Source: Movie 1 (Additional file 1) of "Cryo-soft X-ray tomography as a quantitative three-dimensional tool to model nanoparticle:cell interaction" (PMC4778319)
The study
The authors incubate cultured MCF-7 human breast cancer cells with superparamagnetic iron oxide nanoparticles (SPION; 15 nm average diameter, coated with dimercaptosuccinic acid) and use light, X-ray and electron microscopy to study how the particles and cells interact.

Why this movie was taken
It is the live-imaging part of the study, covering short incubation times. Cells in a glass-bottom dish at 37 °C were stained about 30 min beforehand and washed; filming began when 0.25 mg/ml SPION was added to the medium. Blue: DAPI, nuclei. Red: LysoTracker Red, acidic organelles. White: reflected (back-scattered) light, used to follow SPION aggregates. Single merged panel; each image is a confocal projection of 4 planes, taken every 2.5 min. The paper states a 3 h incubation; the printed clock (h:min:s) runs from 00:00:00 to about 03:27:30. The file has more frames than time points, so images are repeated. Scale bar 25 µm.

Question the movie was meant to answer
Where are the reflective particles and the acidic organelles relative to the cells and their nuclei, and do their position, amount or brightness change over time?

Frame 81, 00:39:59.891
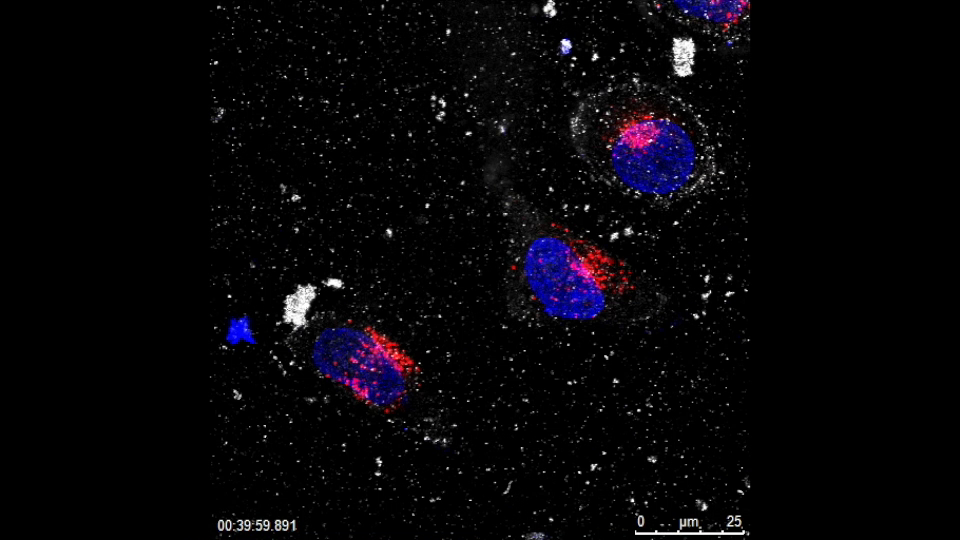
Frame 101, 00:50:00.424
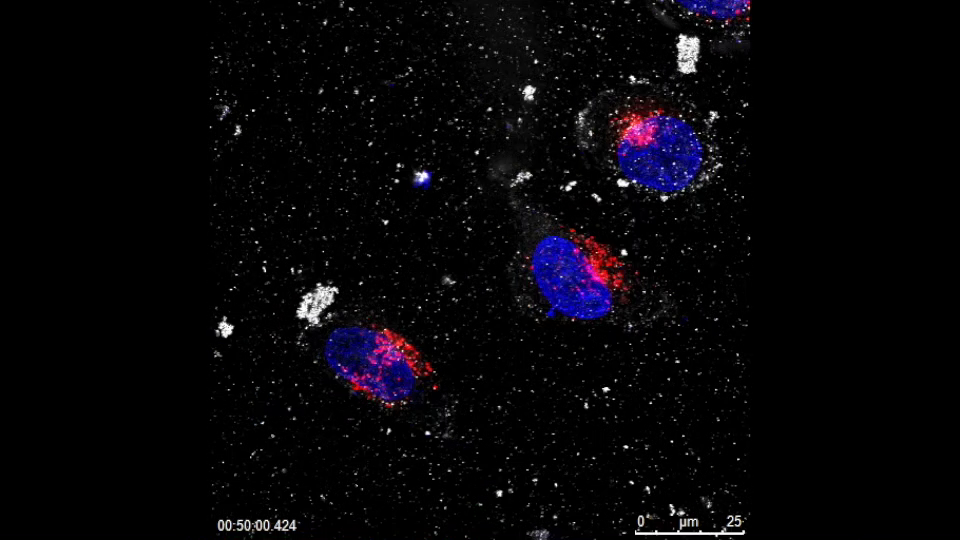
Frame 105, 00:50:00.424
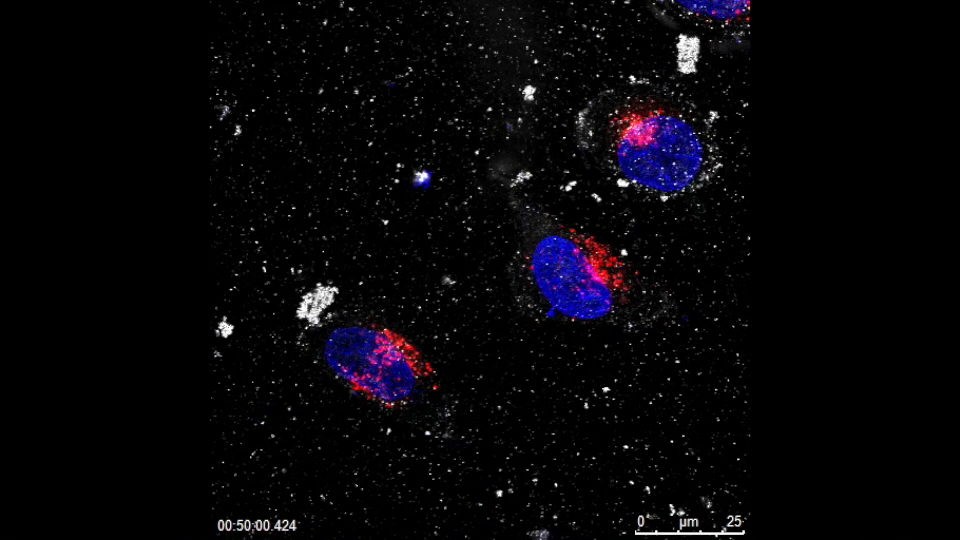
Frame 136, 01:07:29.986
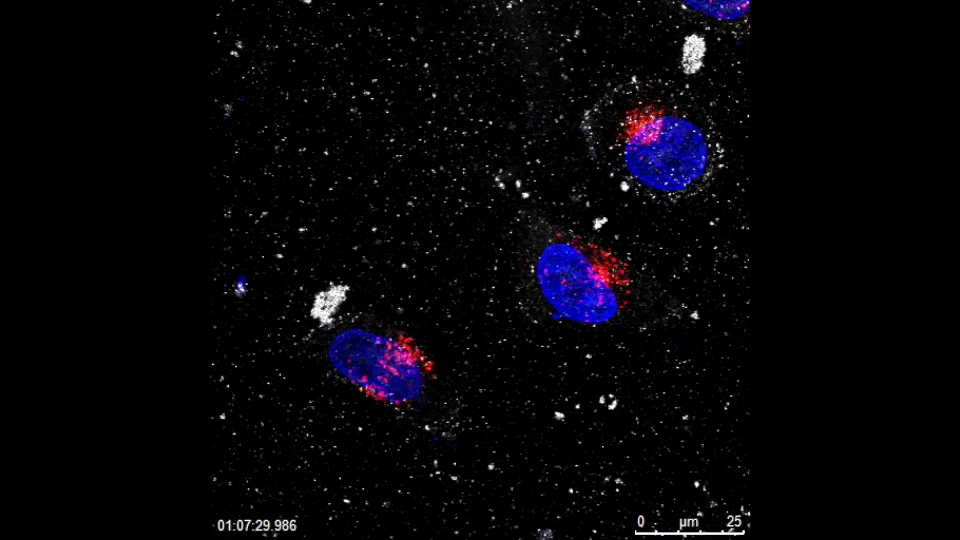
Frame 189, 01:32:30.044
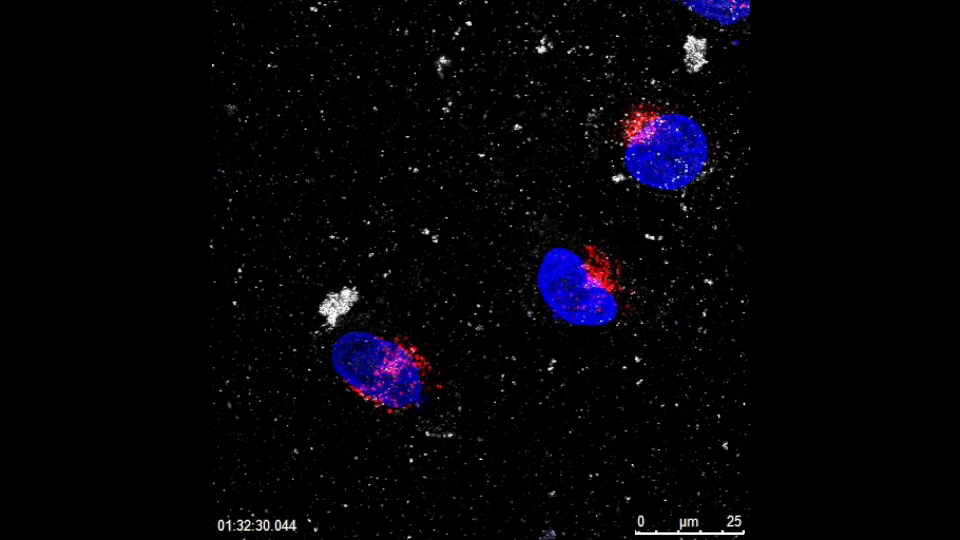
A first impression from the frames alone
One of three neighbouring cells accumulates reflective material over its acidic organelles. Seen: fine reflective specks build up over the rounder cell's LysoTracker cluster. My notes put them at about 1-2% of its area before 00:25, 8% at 00:50, 30% at 02:30 and about 20% at the end, while its nucleus stays near 1-2%. The central cell's equally compact juxtanuclear cluster reaches only about 5%, and the elongated cell's vesicles show no sustained rise. Established: these particles have been reported in MCF-7 vesicles from 0.5 h and in LysoTracker-positive organelles at 24 h. Inference: if the specks are SPION, uptake or trafficking speed differs greatly between adjacent cells in the same medium. LysoTracker fades while reflection rises, so bleed-through is an unlikely cause. Intrinsic organelle reflection, particles on the overlying membrane and cluster compaction remain alternatives.

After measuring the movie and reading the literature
One neighbouring cell gathers more reflective specks
In one movie of breast cancer cells bathed in iron particles, bright reflective specks built up strongly over the acidic organelles of one of the three cells that could be measured, and only weakly or not at all in the other two.

The needed controls are missing: there is no particle-free reflection movie, no single planes and no second field. What follows rests on one strongly loading cell out of three that can be measured.

That cell does what the first reader said. Its acidic cluster starts almost free of bright specks and fills: 1.4% of the area at 10-25 min, 6% at 40-60 min, 24% at 140-160 min, 19% at the end. The central cell reaches 4%, the elongated one 2.6%. The ordering holds at four thresholds and at equal area (35, 8 and 3%), and the rounder cell's value lies far above chance overlap with background specks. The size of the rise depends on the measure: speck pixels increase about tenfold, summed reflection only about twofold, and both fall somewhat after 160 min.

LysoTracker bleed-through and gain are poor explanations. Red fades and a fixed aggregate dims while the cluster brightens, and the equally red central cluster stays much darker. But the dimming and lost glare suggest focal drift, and a taller cell may have been sampled more favourably. I give that rival 30%.

Why the cells differ is untested. The rounder cell has a dense belt of specks near its nucleus from the first minutes, which the central and elongated cells lack, so greater early capture was attractive. The corner cell weakens it: it too has an early belt (4.6%), yet the small visible part of its acidic region shows no sustained filling. Most of that region is outside the frame, so it neither supports nor refutes. Belts are thus seen in two of four cells, strong filling in one, and I put early capture at 35%. The belt's closing on the nucleus could also be a rising focal slice, and no specks were tracked.

The paper reports most of this. It describes the early halo and late perinuclear reflection, and Fig. 1b is this same cell. It does not compare it with the neighbours. Its X-ray data at 3 h already vary widely (7, SD 6 cubic micrometres). Uneven uptake between cells is well established, and the same particles were earlier found in MCF-7 vesicles and acidic organelles.

The observation is sound, the SPION reading is likely (80%) but uncontrolled, and a true difference in load is favoured (60%). What remains new is a small one: the cell chosen for the figure is the strongest loader of the three measurable cells in this field.

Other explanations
(1) Optical sampling: a taller cell with its cluster better placed in the slab. For: glare vanishes after t=0, the fixed aggregate dims, and the belt closes on the nucleus as a rising slice through a dome would give. Against: red brightness of round and central clusters is alike (78 vs 80); fine red contrast is if anything lower in the rounder cell (0.26 vs 0.29), so it is not obviously in better focus. About 30% as main cause of the contrast. (2) Intrinsic organelle reflection: no control, and PMC5047631 reports weak background reflection in control cells but no high-intensity spots; the equally red central cluster stays darker here. About 10%. (3) Specks on the membrane above the cluster: not excluded without z; about 10%. (4) LysoTracker bleed-through: opposite time course, neighbours equally red; under 3%. (5) Compaction alone: area halves but thresholded specks rise about tenfold and summed reflection about twofold, which compaction of constant material would not raise; it can, however, help push pixels over threshold. Under 10%. (6) Faster trafficking or cell-cycle stage with equal capture: untested; about 20% among causes.

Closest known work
Nearest: PMC4778319 (source; opened): same cell, halo then perinuclear reflection, and large SDs for loaded vesicles at 3 h. Left as new: only the measured contrast with two live neighbours. PMC4403785 (opened in passages): same particle and cell line; SPION in vesicles by 0.5 h, LysoTracker overlap at 24 h; no live comparison between cells in the passages read. PMC6538724 (opened in passages): uptake highly variable between cells, explained by number of loaded endosomes and cell area; quantum dots, A549 and other lines, not this live system. PMC5047631 (opened in passages): confocal reflectance of SPION and cerium dioxide in HeLa, live cerium dioxide delivery to lysosomes, need for untreated controls. PMC9131125 (not opened; abstract only): variability in internalisation by flow cytometry.

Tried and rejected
Frame repeats, bleed-through, chance overlap, threshold choice and large drifting aggregates were tested. The speck-size filter wrongly removed merged specks in the rounder cluster at threshold 60; unfiltered values were rerun in a check. Halo-to-cluster mass transfer is not claimed: the halo falls mainly between 70 and 90 min, the cluster rises in two steps (35-50, 100-150 min), and focus drift also lowers the halo. Unfiltered peripheral counts in the elongated cell are dominated by its aggregate and were discarded. My earlier statement that the early belt marks only the high-loading cell was withdrawn after measuring the corner cell.

